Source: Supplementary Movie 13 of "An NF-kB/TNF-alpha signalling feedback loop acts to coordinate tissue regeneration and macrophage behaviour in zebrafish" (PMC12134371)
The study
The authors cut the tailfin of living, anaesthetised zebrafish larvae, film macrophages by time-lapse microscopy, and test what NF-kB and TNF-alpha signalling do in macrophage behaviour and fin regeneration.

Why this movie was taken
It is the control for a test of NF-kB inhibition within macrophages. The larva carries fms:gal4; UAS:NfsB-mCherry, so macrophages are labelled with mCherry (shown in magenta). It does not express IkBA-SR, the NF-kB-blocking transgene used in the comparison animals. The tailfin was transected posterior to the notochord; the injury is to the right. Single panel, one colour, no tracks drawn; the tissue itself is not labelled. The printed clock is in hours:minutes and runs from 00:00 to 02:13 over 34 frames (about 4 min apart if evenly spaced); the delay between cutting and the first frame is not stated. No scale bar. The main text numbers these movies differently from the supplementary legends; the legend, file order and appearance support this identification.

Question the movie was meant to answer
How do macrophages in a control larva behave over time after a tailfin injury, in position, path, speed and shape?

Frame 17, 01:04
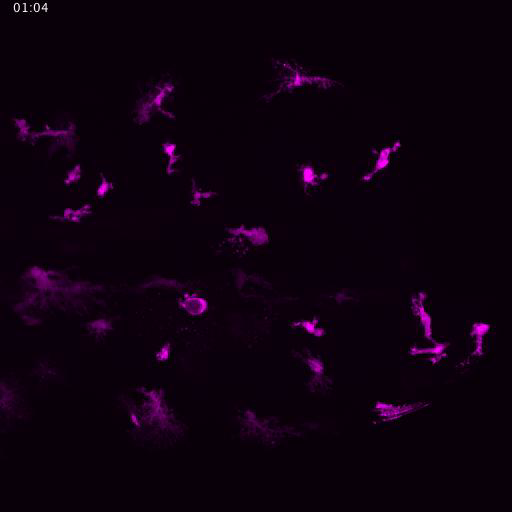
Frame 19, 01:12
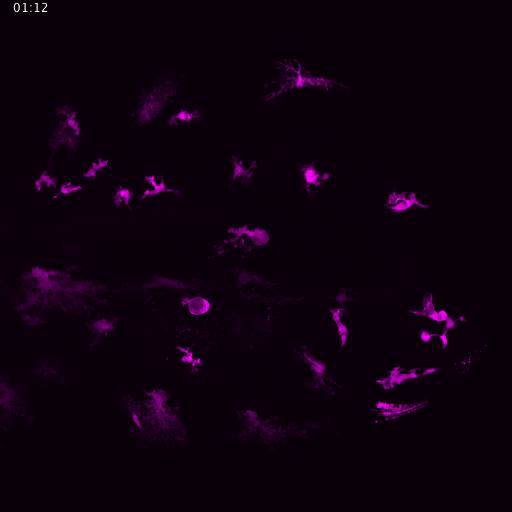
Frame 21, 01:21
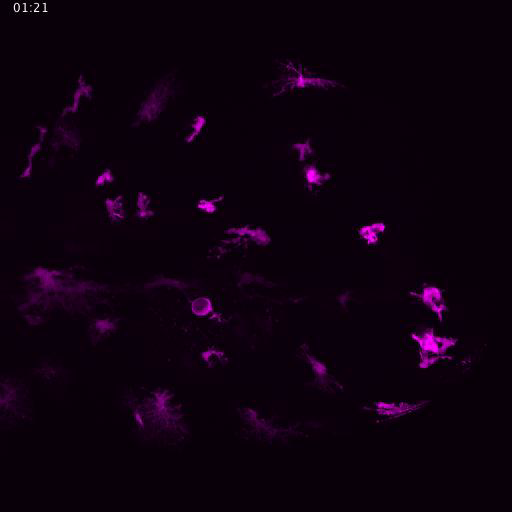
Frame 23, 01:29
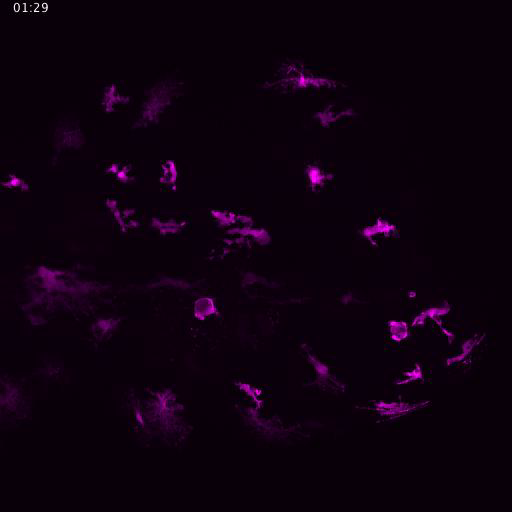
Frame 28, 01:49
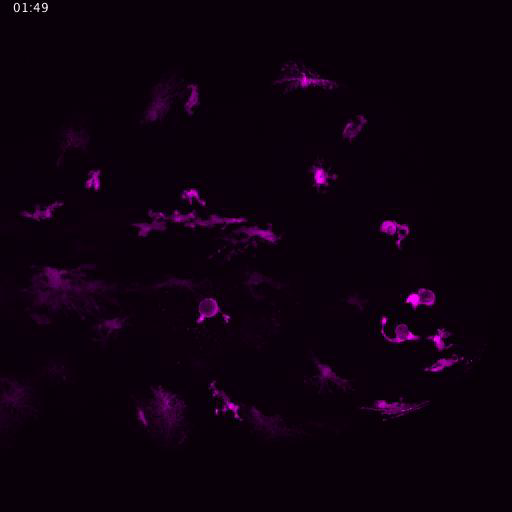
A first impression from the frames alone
Separate macrophages near the wound take on the same one-big-sphere form within about half an hour. Frames: no wound-side cell shows a clean sphere in the first 80 minutes. From 01:25 to 01:49 three cells do, each with a bright rim or cap and a dimmer interior, and the spheres look similar in size. The dorsal one seems traceable as an isolated cell from the margin, so it apparently joined no ventral cluster; trunk-side macrophages show no comparable sphere. Known: efferocytosis and macropinocytosis both make large compartments. Inference: close timing and similar size suggest a local, time-dependent trigger at the wound, such as dying cells becoming available at once, or an activation or osmotic switch. One control larva cannot show whether this is typical.

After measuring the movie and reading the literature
Two wound macrophages each carry one large sphere
In one cut zebrafish larval fin, 2 of the 3 proposed cells near the wound each came to carry one large dim ball with a bright rim, but a cell far from them showed the same form from the first frame, so the movie gives no good evidence of a shared switch at the wound; what the balls contain is untested.

The tests that would settle a cause, labelled cargo, fluid dye, z-stacks and further control larvae, cannot be run here. What follows separates what is seen from what is inferred, for one larva.

The first reader proposed that three macrophages near the cut fin take on the same one-big-sphere form within half an hour, perhaps through a local timed trigger. Two of the three do show a large clean ring. Cell A has it by eye from 01:25 and by circle fit at 01:33-01:45 (four frames, 12-15 px); cell B by fit at 01:45-01:49 (two frames, 11-13 px). The interior is 0.50-0.64 as bright as the rim. In neighbouring frames the fits fail or return rings of 7-9 px, so a steady, lasting compartment is not demonstrated. The dorsal cell C has smaller, changing holes of 9-10 px.

The proposed place and timing do not hold. Cell T, some 190-225 px to the left, is a ring with cap or arms in all 16 frames viewed, from first to last, and its size (12-17 px) and interior brightness (0.55-0.68 of rim) overlap those of A and B. At least two other wound-side cells show no sphere meanwhile. Earlier absence is itself uncertain: the first frames are near saturation, and the detector marks a few earlier wound-side places, such as frame 15, which look like lobes or loops by eye.

Of four other movies scanned, none gave a confirmed sphere; movie 17 has one unresolved ring-like hole in a saturated cluster, and two movie 14 candidates proved transient. Sparse sampling and saturation make this weak.

The likeliest cause, inferred at about 50-55%, is a large phagosome in each cell, formed independently. Zebrafish microglia are known to take up one dying neuron at a time, visible through the phagocyte's own label. T's persistence for over two hours without change of size sits less well with digestion and keeps a fluid vacuole open; a nucleus or folded cell in projection also remains possible. Neutrophil cargo is uncertain: one larval study found little efferocytosis but cites others that saw it.

The source paper's text and Figure 6 do not describe these spheres. Its supplementary pages were not viewed. What is left is an ordinary macrophage form in two cells, of untested content.

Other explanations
(1) Fluid vacuole, macropinosome or osmotic swelling, about 20-25%: fits the smooth outline and T's persistence; no fluid marker, untested. (2) Nucleus, whole-cell rounding or projection of a folded cell, about 20%: the failed and smaller fits in frames beside the clean rings are compatible with changing orientation; against, in the best frames the ring lies beside a separate cap and arms. Untested without z-stacks. (3) Mitotic rounding, about 2%: not tested by lineage tracking; dim interior and arms are not typical. (4) Common wound-timed switch, about 3-4%: close onsets of 2 cells; against, T from frame 1, C does not match, and at least two other wound-side cells in the same frames show no sphere by eye. (5) Display or compression artefact: unlikely for A, B and T, as the rings occur in successive frames and move with the cell.

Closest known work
Nearest opened: PMC9674339 (passages), zebrafish microglia engulf one apoptotic neuron at a time, the phagosome visible from the phagocyte's membrane label alone. Same: one round phagosome per macrophage-lineage cell. Differs: brain, membrane label, identified cargo. PMC7604347 (passages), larval heart and tail injury: very little neutrophil apoptosis or efferocytosis; it also cites earlier work that did observe macrophage efferocytosis of neutrophils in other injury models, so cargo stays open. Abstract only: PMC10110399 (Langerhans cells engulf axon debris in adult zebrafish epidermis), PMC4553390 (microglia and dying neurons). Left as new: only that 2 fin-wound cells in one larva show a single large sphere of unknown content. The search was limited.

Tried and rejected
Three equal spheres: rejected, 2 of 3. No sphere on the trunk side: rejected, T. First fits for T were at a wrong position, discarded and repeated. A check also gave smaller, unstable circles for A and B (often 4-5 px radius), because that score did not require a dark surround; superseded by a check. Counting spheres over time by detector: rejected, many false hits on loops and pigment-like background cells. One detector run printed nothing.

